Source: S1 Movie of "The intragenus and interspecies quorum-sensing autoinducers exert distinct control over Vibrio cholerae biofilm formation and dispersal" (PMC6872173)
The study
The authors develop a static-growth imaging assay for V. cholerae (O1 El Tor strain C6706) on glass, in which the cells' own autoinducers can accumulate, and use it to study how quorum sensing affects biofilms.

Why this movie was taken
It is part of the basic description of the assay, comparing wild type with mutants. Six labelled panels: top, WT, ΔvpsL (cannot make the major matrix polysaccharide), luxO D61A (locked in the high-cell-density quorum-sensing mode); bottom, luxO D61E (locked in the low-cell-density mode), ΔhapR (lacks the high-cell-density master regulator), ΔvqmR (lacks a regulatory RNA of a separate quorum-sensing pathway). Transmitted-light brightfield, no fluorescent marker; the authors use attenuation of light as the measure of biofilm biomass. Minimal (M9) medium with glucose and casamino acids, 30°C, one image every 30 min; printed clock 02:00 to 15:30 h. Imaging began after 1 h of attachment, washing and 1 h more. No scale bar; the magnification of this movie is not stated.

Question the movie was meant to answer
What happens on the glass surface over time in each strain, and do the strains differ?

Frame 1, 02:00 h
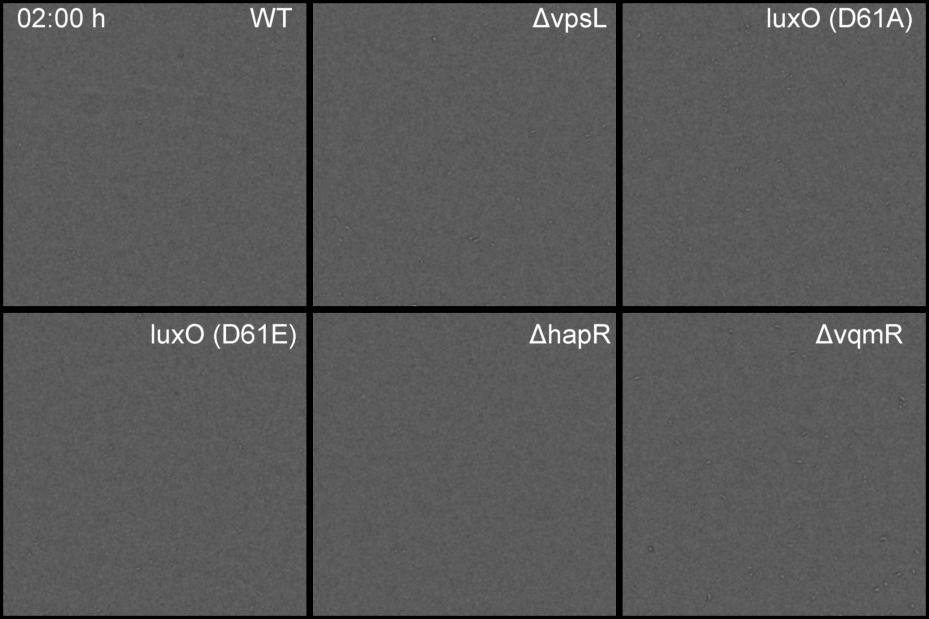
Vibrio cholerae founder cells are sitting on glass after attachment and washing, and none has yet built a biofilm. In other work, cells attach with their flagellum and MSHA pili, then divide inside a matrix of Vibrio polysaccharide (VPS) and proteins that hold the daughters together. Quorum sensing governs that program. At low density, phosphorylated LuxO drives small RNAs that block HapR production, so matrix genes can be expressed. As CAI-1 and AI-2 accumulate, LuxO loses its phosphate, and HapR rises and represses matrix genes. Separately, the autoinducer DPO acts through VqmA to induce VqmR, which represses the biofilm activator VpsT.

Because the medium is static, secreted autoinducers can build up, so the wild type can pass through both density states, while the mutants fix or remove individual steps. The comparison tests which steps control accumulation and, possibly, later loss of biomass.

At 02:00 every strain is near baseline: the fields transmit light evenly, with no dark clusters. Scattered specks, probably single cells or pairs, are clearest in ΔvqmR, ΔvpsL and D61A and barely detectable in wild type, D61E and ΔhapR. Seeding or focus could explain that difference, so it says nothing yet about quorum sensing.

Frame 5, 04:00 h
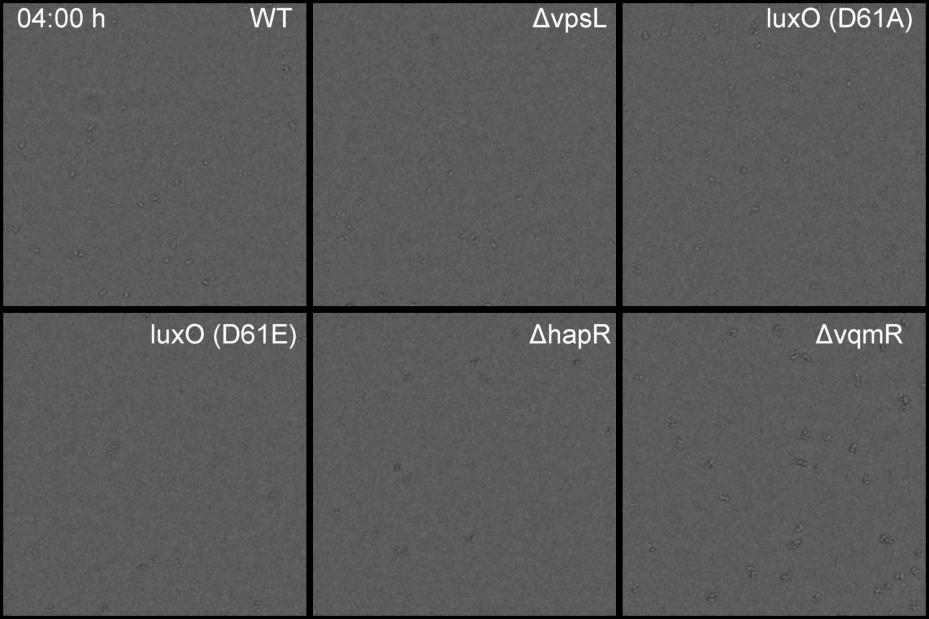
Attached founders are now dividing and keeping their daughters beside them, the first step toward microcolonies. This is clearest in ΔvqmR, where cells stay at the same sites from 02:00 and many single specks become pairs or compact groups of a few cells, step by step over the two hours. Growth in place, rather than cells gathering from elsewhere, explains this best. Early VPS and matrix proteins probably help hold the daughters, though the matrix itself is invisible here.

Wild type now shows many scattered small specks, and ΔhapR and D61E show fewer, some of them small clusters. Division, late attachment or better focus could each have made these cells visible. D61A cells fade at 03:30 and return by 04:00, so focus clearly affects detection. ΔvpsL shows little net gain, which would fit daughters leaving without VPS, but its cells are too faint to tell.

ΔvqmR's lead cannot yet be credited to VpsT derepression, because more of its cells were visible at the start.

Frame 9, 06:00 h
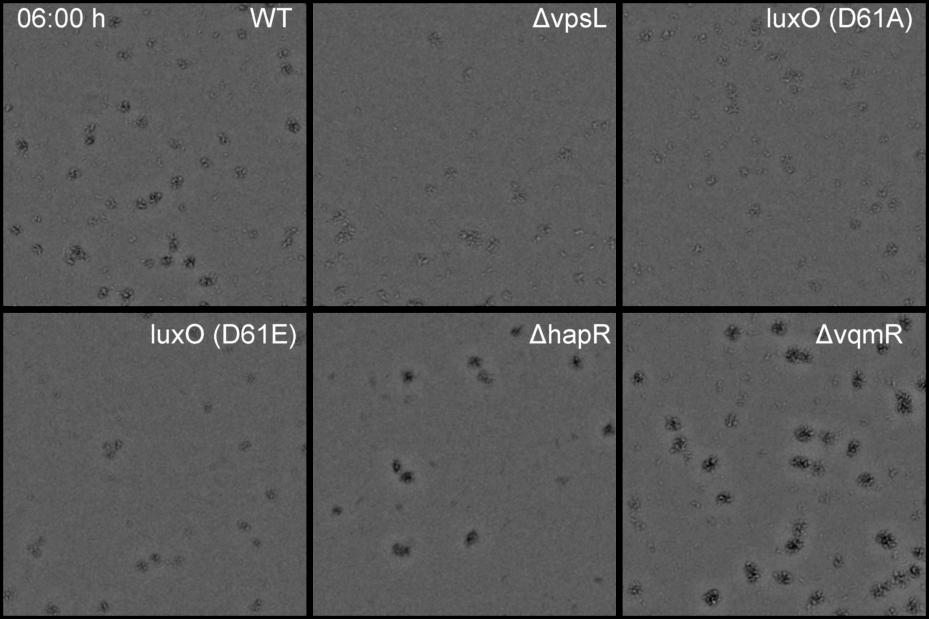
Founders in wild type, ΔhapR and ΔvqmR have grown into microcolonies. Cells at the same sites turn into compact clusters that block more light each half hour, fastest after about 05:00, so division is probably now stacking cells in depth as well as spreading them. Wild type is still gaining biomass, which suggests HapR has not yet shut down its matrix program.

ΔvpsL and D61A cells also multiply in place, but their groups stay pale and loose, with individual cells still discernible. This fits missing VPS in one and constant HapR repression of matrix genes in the other: growth continues, but cells do not pack into dense clusters. It corrects my earlier reading of ΔvpsL, since many daughters do stay near their founders without VPS.

D61E clusters remain smaller and paler than ΔhapR's, although both should lack HapR activity; a later start, focus or HapR-independent effects of LuxO could explain this. ΔvqmR has the largest clusters, but its early lead still confounds any VpsT effect.

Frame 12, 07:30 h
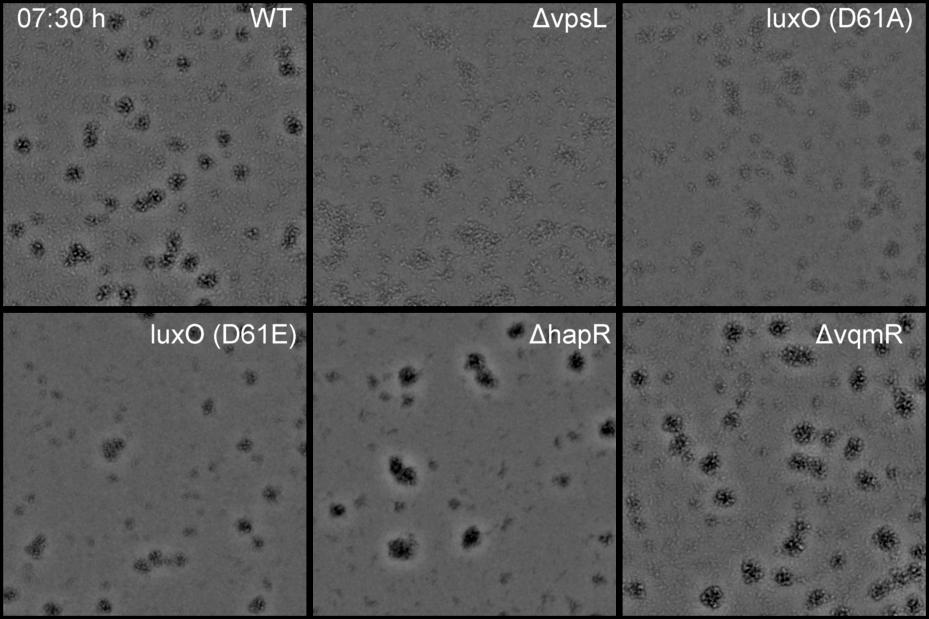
The microcolonies are all still adding biomass, but their rates now begin to diverge. ΔhapR clusters widen and darken at every step, neighbours merge, and small clusters appear between them, as expected if cells without HapR never shut down matrix production. Wild-type clusters keep darkening right up to 07:30, while ΔvqmR clusters have nearly stopped darkening at their centres since 07:00 and gain mainly in width. Fine specks, probably newly settled, shed or swimming cells, fill the spaces between clusters in both. In the companion movie of wild-type cells in this study, HapR-mNG in the clusters rises about threefold between 06:30 and 07:30, so autoinducers are probably already raising HapR here, though no biofilm has visibly dispersed. Wild type is catching up, so ΔvqmR's early lead looks like a head start more than a sustained VpsT effect.

ΔvpsL cells spread into broad, pale, ragged patches with many cells in between: they divide but probably stay nearly flat because VPS is needed to pack them upward. D61A groups broaden and roughly double their contrast since 06:00, yet remain only about a third as dark as wild type: HapR repression seems to limit cluster building without preventing it. D61E clusters grow steadily yet still lag ΔhapR, so LuxO effects beyond HapR, or focus, remain possible.

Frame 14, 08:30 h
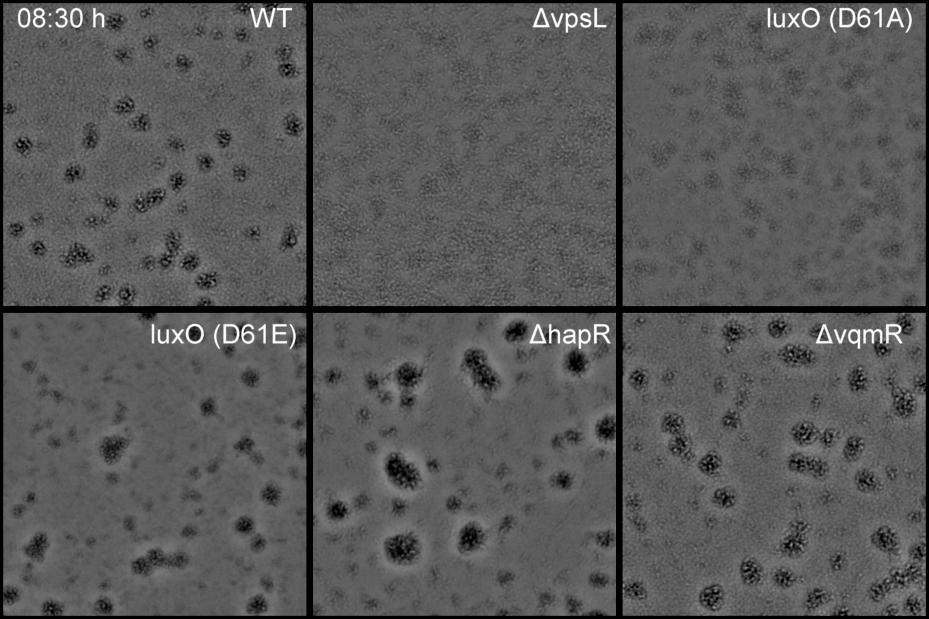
Wild type and ΔvqmR have stopped adding biofilm biomass, while the two strains without HapR activity keep building. Wild-type clusters hold their sites, outlines and darkness from 07:30 to 08:30, a true plateau. ΔvqmR clusters become paler at their centres but wider, so their total light loss hardly changes; cells may be loosening outward or rearranging, and net dispersal is not yet seen in either strain. A growing haze of cells fills the gaps. The plateau fits rising HapR stopping matrix production, and ΔvqmR reaches it too, so losing VqmR alone does not keep growth going.

ΔhapR clusters widen at each step, partners fuse into single masses and small ones darken nearby, roughly doubling the strain's total light loss in an hour. D61E clusters do the same, with many small ones appearing, so their lag looks more like a delay than a lower ceiling. Continued growth in both makes general nutrient exhaustion a weaker explanation for the wild-type plateau, though cell densities differ.

ΔvpsL patches are merging into an almost even, pale layer as cells fill the gaps between them. D61A groups broaden, blur and are still darkening by nearly a third, so cells with HapR locked on can still gather into pale clusters.

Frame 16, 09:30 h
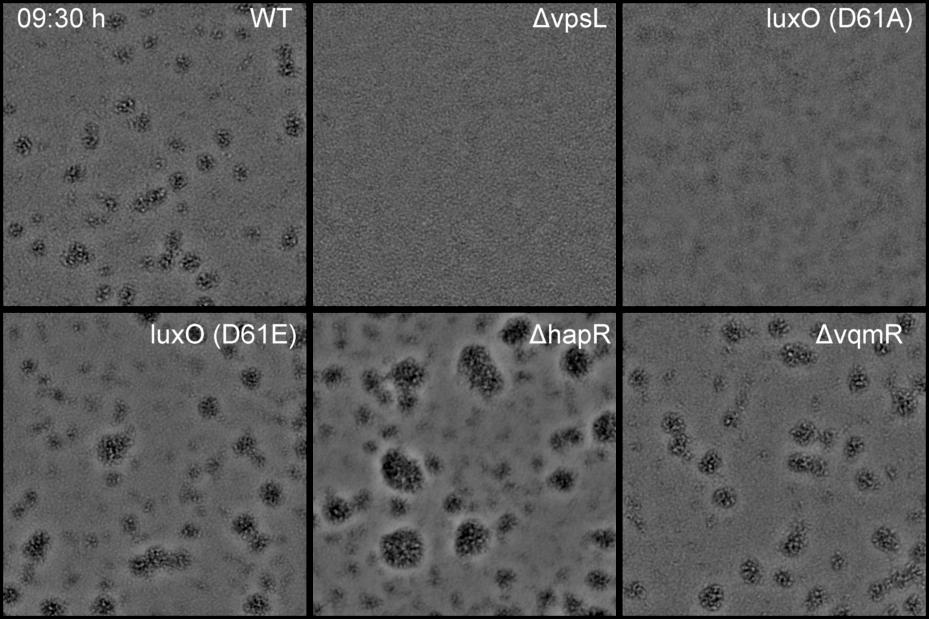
Wild-type and ΔvqmR biofilms now move from a plateau into loss. In both strains, clusters keep their sites and outlines but have lost about a quarter to a third of their contrast, most of it since 09:00. Large and small clusters fade by similar fractions, and the thinning is spread across whole clusters, so cells are probably leaving throughout them rather than whole clusters detaching. Rising HapR could drive this by shutting off matrix genes; in other work, exit also requires matrix breakdown and motility (PMC7768729), neither visible here. Since ΔvqmR thins along with wild type, VqmR is not needed for this step.

ΔhapR clusters still widen, and small ones between them darken, so without HapR accumulation continues. D61E clusters built up until about 09:00 and then nearly level off, without loss. The largest ΔhapR clusters look more granular inside while still expanding, perhaps because they are outgrowing the focal plane.

ΔvpsL cells now show an even, fully grained texture without patches. D61A groups peak at about 08:30–09:00 and then start to fade, by roughly a third, while cell-like grain increases in the gaps between them. The simplest reading in both is a crowded, unstacked population evening out over the glass, although some cells may also be leaving.

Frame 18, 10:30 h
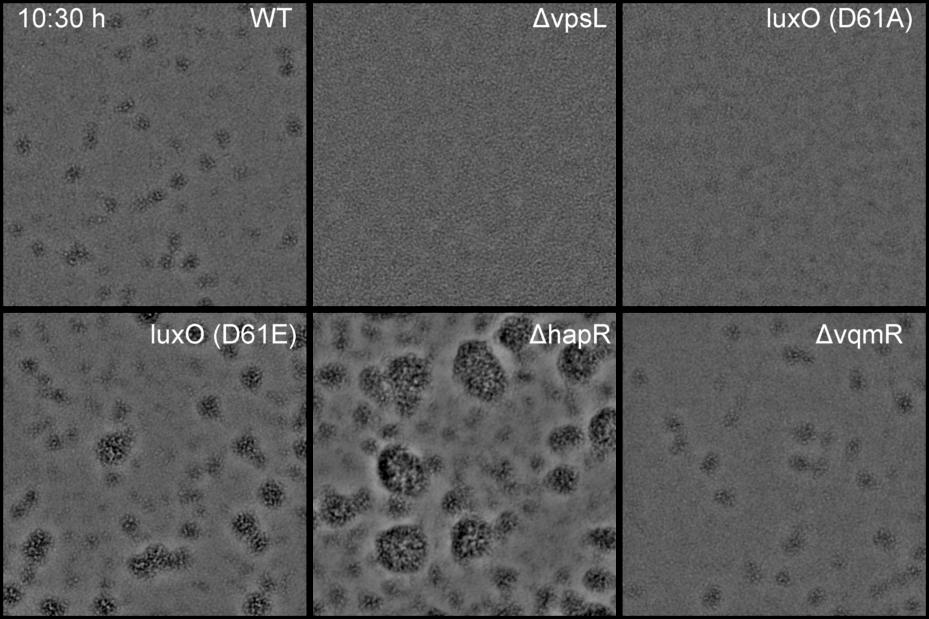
Wild-type and ΔvqmR biofilms are now dispersing in earnest. Their clusters keep their sites and nearly their width but fade, modestly by 10:00 and faster by 10:30, when wild type retains about half of its peak contrast and ΔvqmR about a third. Fading in place, with the haze between clusters thinning as well, makes real cell loss more likely than falling contrast. Cells are probably leaving individually as autoinducer-driven HapR shuts down matrix genes; the acceleration suggests that existing matrix must first weaken or be digested. ΔvqmR loses biomass at least as fast as wild type, so VqmR is dispensable for exit.

ΔhapR clusters still expand and press into neighbours, supporting HapR as the switch. D61E clusters instead barely change: low-density signalling holds dispersal off so far, but their growth has stalled below ΔhapR's size, which weakens my earlier reading of a simple delay. Nutrients or LuxO effects beyond HapR could limit them.

D61A groups fade to about a quarter of their peak contrast, but the fine grain of cells is now almost as strong in the former gaps as in the former groups. Its clusters are therefore dissolving into an even covering, and loss from the surface is not shown. ΔvpsL stays an even, unclustered texture.

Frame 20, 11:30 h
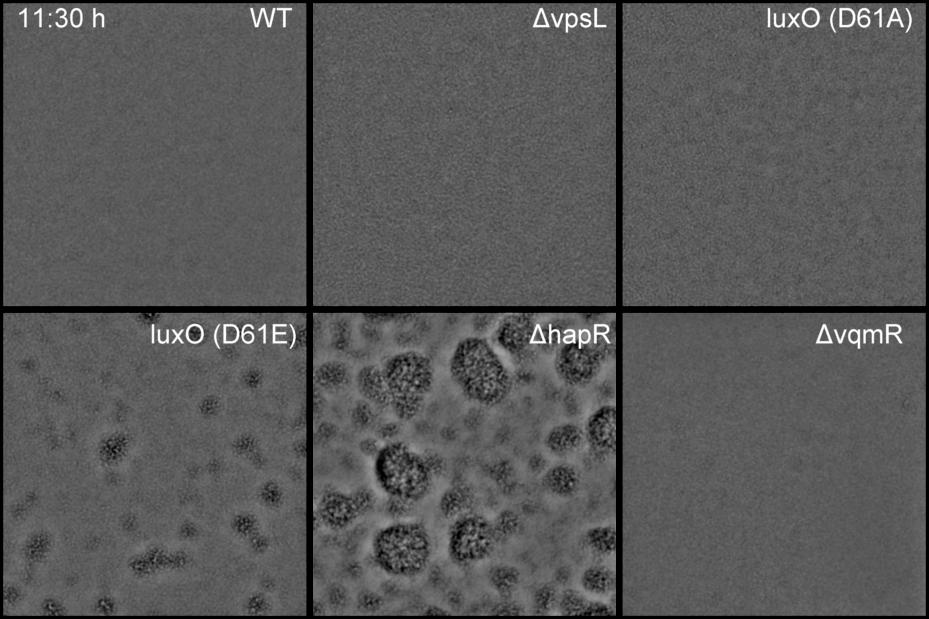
Wild-type and ΔvqmR biofilms complete their dispersal: at 11:00 wild-type clusters keep about a fifth of their peak contrast and ΔvqmR clusters about a tenth, and only the barest traces remain at 11:30. Clusters of different sizes empty almost together, as expected if the whole population responds to a shared cue such as accumulated autoinducers, though starvation would also be shared. Fading in place suggests cells leave one by one, probably after HapR stops matrix production and the old matrix is breached. The cells need not be far away: in the companion movie of wild-type cells, HapR-mNG-bright cells fill the field over this hour, except at the former cluster sites, which stay darker, perhaps because leftover matrix excludes them.

D61E clusters begin to pale by 11:00 and have lost nearly half their contrast by 11:30, the small ones most. This weakens my claim that low-density signalling blocks dispersal; it may only delay it. Phosphomimetic LuxO may allow some HapR, or nutrient stress may act independently.

ΔhapR clusters keep their size and density but barely expand, consistent with HapR being needed for exit, while nutrients or crowding may limit growth. ΔvpsL and D61A remain unclustered; ΔvpsL's fine texture is weakening, while D61A's persists.

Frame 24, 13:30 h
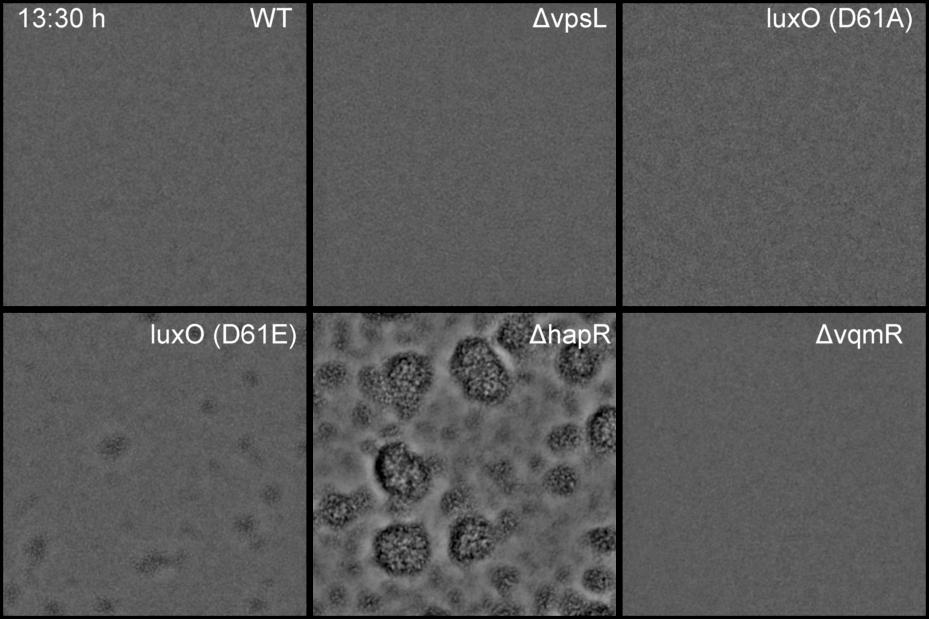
The D61E biofilms keep dispersing, but slowly and incompletely. Their clusters pale at every half-hour step without moving; the small ones fade from view first, while the larger ones persist as faint remnants at about a quarter of peak contrast at 13:30. Their fall from about four-fifths of the peak took three hours; wild type went from about four-fifths to a fifth in roughly two. Cells are therefore probably leaving D61E clusters one by one in the same way, but at a lower rate. Phosphomimetic LuxO probably keeps HapR low without abolishing it, so matrix production is shut down late or only partly.

ΔhapR clusters keep their outlines, density and neighbours throughout, neither growing nor emptying. Even its small clusters, about the size of those D61E has lost, stay, so cluster size is a poor explanation for the difference. A growth limit alone therefore does not release cells, which weakens starvation as a sufficient cause of D61E loss and points to residual HapR.

Wild type and ΔvqmR show no new clusters, so dispersed cells are not rebuilding. The fine ΔvpsL texture smooths out, perhaps through departure or defocus; D61A stays unclustered and keeps more of its grain.

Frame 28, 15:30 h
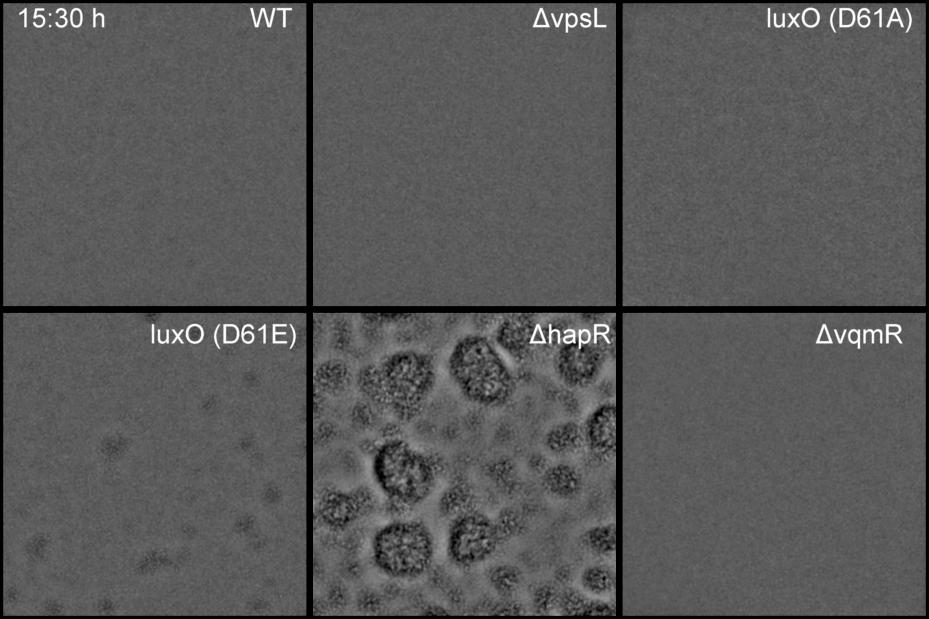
The system has settled into its end state. D61E remnants pale only slightly further until about 14:00 and then hold at roughly a fifth of their peak contrast, so the loss has nearly stopped with the larger clusters still faintly there. This fits partial dispersal, perhaps because phosphomimetic LuxO permits only a little HapR; some of the remnant could also be cells trapped in undigested matrix. The clearest late change is in D61A, whose even grain of cells persists to 14:00 and mostly vanishes by 14:30, through departure or a focus shift.

ΔhapR clusters keep their outlines and granular interiors for two more hours, so cells without HapR stay put long after wild type has emptied. Small ones look somewhat paler from 14:00, when the grain of the whole field also sharpens, so focus may explain that. Since the clusters have stopped growing, their persistence need not mean that matrix is still being made, as I implied at 07:30; existing matrix that is never breached would suffice.

Wild type and ΔvqmR remain without clusters. In the companion wild-type movie, HapR-mNG cells still crowd the field at this time, so persistent HapR probably prevents rebuilding, though spent medium could contribute. An even layer or swimming cells would go unseen here, so bare-looking fields need not be empty.

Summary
Attached V. cholerae cells divide and hold their daughters in a matrix until quorum sensing ends the biofilm phase. From sparse founders at 02:00, wild type and ΔvqmR built dense microcolonies, plateaued around 07:30–09:00, thinned in place, then emptied faster between about 10:00 and 11:00, leaving no clusters at 11:30. Accumulated autoinducers probably dephosphorylated LuxO and raised HapR, stopping matrix production; in the companion wild-type movie, HapR-mNG rises in clusters just before the plateau. Matrix breakdown and motility, known from other work (PMC7768729), were not visible.

ΔhapR clusters kept widening and merging until about 10:30, then stayed to 15:30. D61E clusters grew more slowly, levelled off from about 09:00, began to pale by 11:00 and held as faint remnants from about 14:00. ΔvpsL cells multiplied in loose groups that became an even, pale layer by 09:30. D61A built pale clusters that darkened until about 08:30–09:00 and then evened out by 11:00. Neither formed dense clusters, consistent with missing VPS and with constant HapR repression of matrix genes. Both later lost most visible texture, D61A last (by 14:30), through departure or defocus.

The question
The movie answers clearly that the strains differ. Wild type and ΔvqmR build and then lose biofilms (06:00, 09:30, 11:30); ΔhapR builds and keeps them (11:30, 15:30); D61E builds and loses them late and incompletely (15:30); ΔvpsL and D61A never build dense clusters (06:00, 09:30). HapR is therefore needed for timely loss, and VqmR is not.

The mechanism is answered only partly. HapR levels, autoinducers, matrix and departing cells are not seen here; the companion movie shows HapR only in wild type, and nutrients are uncontrolled. Each field's average brightness is held constant, so an even layer of cells leaves no net attenuation, and a field without clusters need not be empty. One field per strain, unequal founder visibility and focus changes limit quantitative comparison, including any small effect of VqmR.

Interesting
1. D61E disperses but ΔhapR does not. ΔhapR clusters about as small as D61E's also persist at 15:30, so cluster size is a poor explanation. Residual HapR in D61E is plausible; moderately sure. Test a hapR reporter in D61E and a D61E ΔhapR double mutant.

2. Wild-type clusters pale for one to one and a half hours before the fastest loss, and those of different sizes empty almost together. Slow matrix weakening followed by release under a shared cue would fit. In the companion movie, HapR-bright cells later fill the field but former cluster sites stay darker, perhaps because emptied matrix remains. The timing is clear, the cause uncertain. Label matrix and HapR together, add autoinducers early, and delete matrix-degrading enzymes or motility genes.

3. ΔvpsL daughters stay near their founders for hours, then spread into an even layer; D61A clusters also dissolve into an even covering, later. Pili or other adhesins may retain cells without VPS; fairly sure of the early retention, unsure of the later spreading. Track labelled single cells, with and without MSHA pili or matrix proteins, in three dimensions.

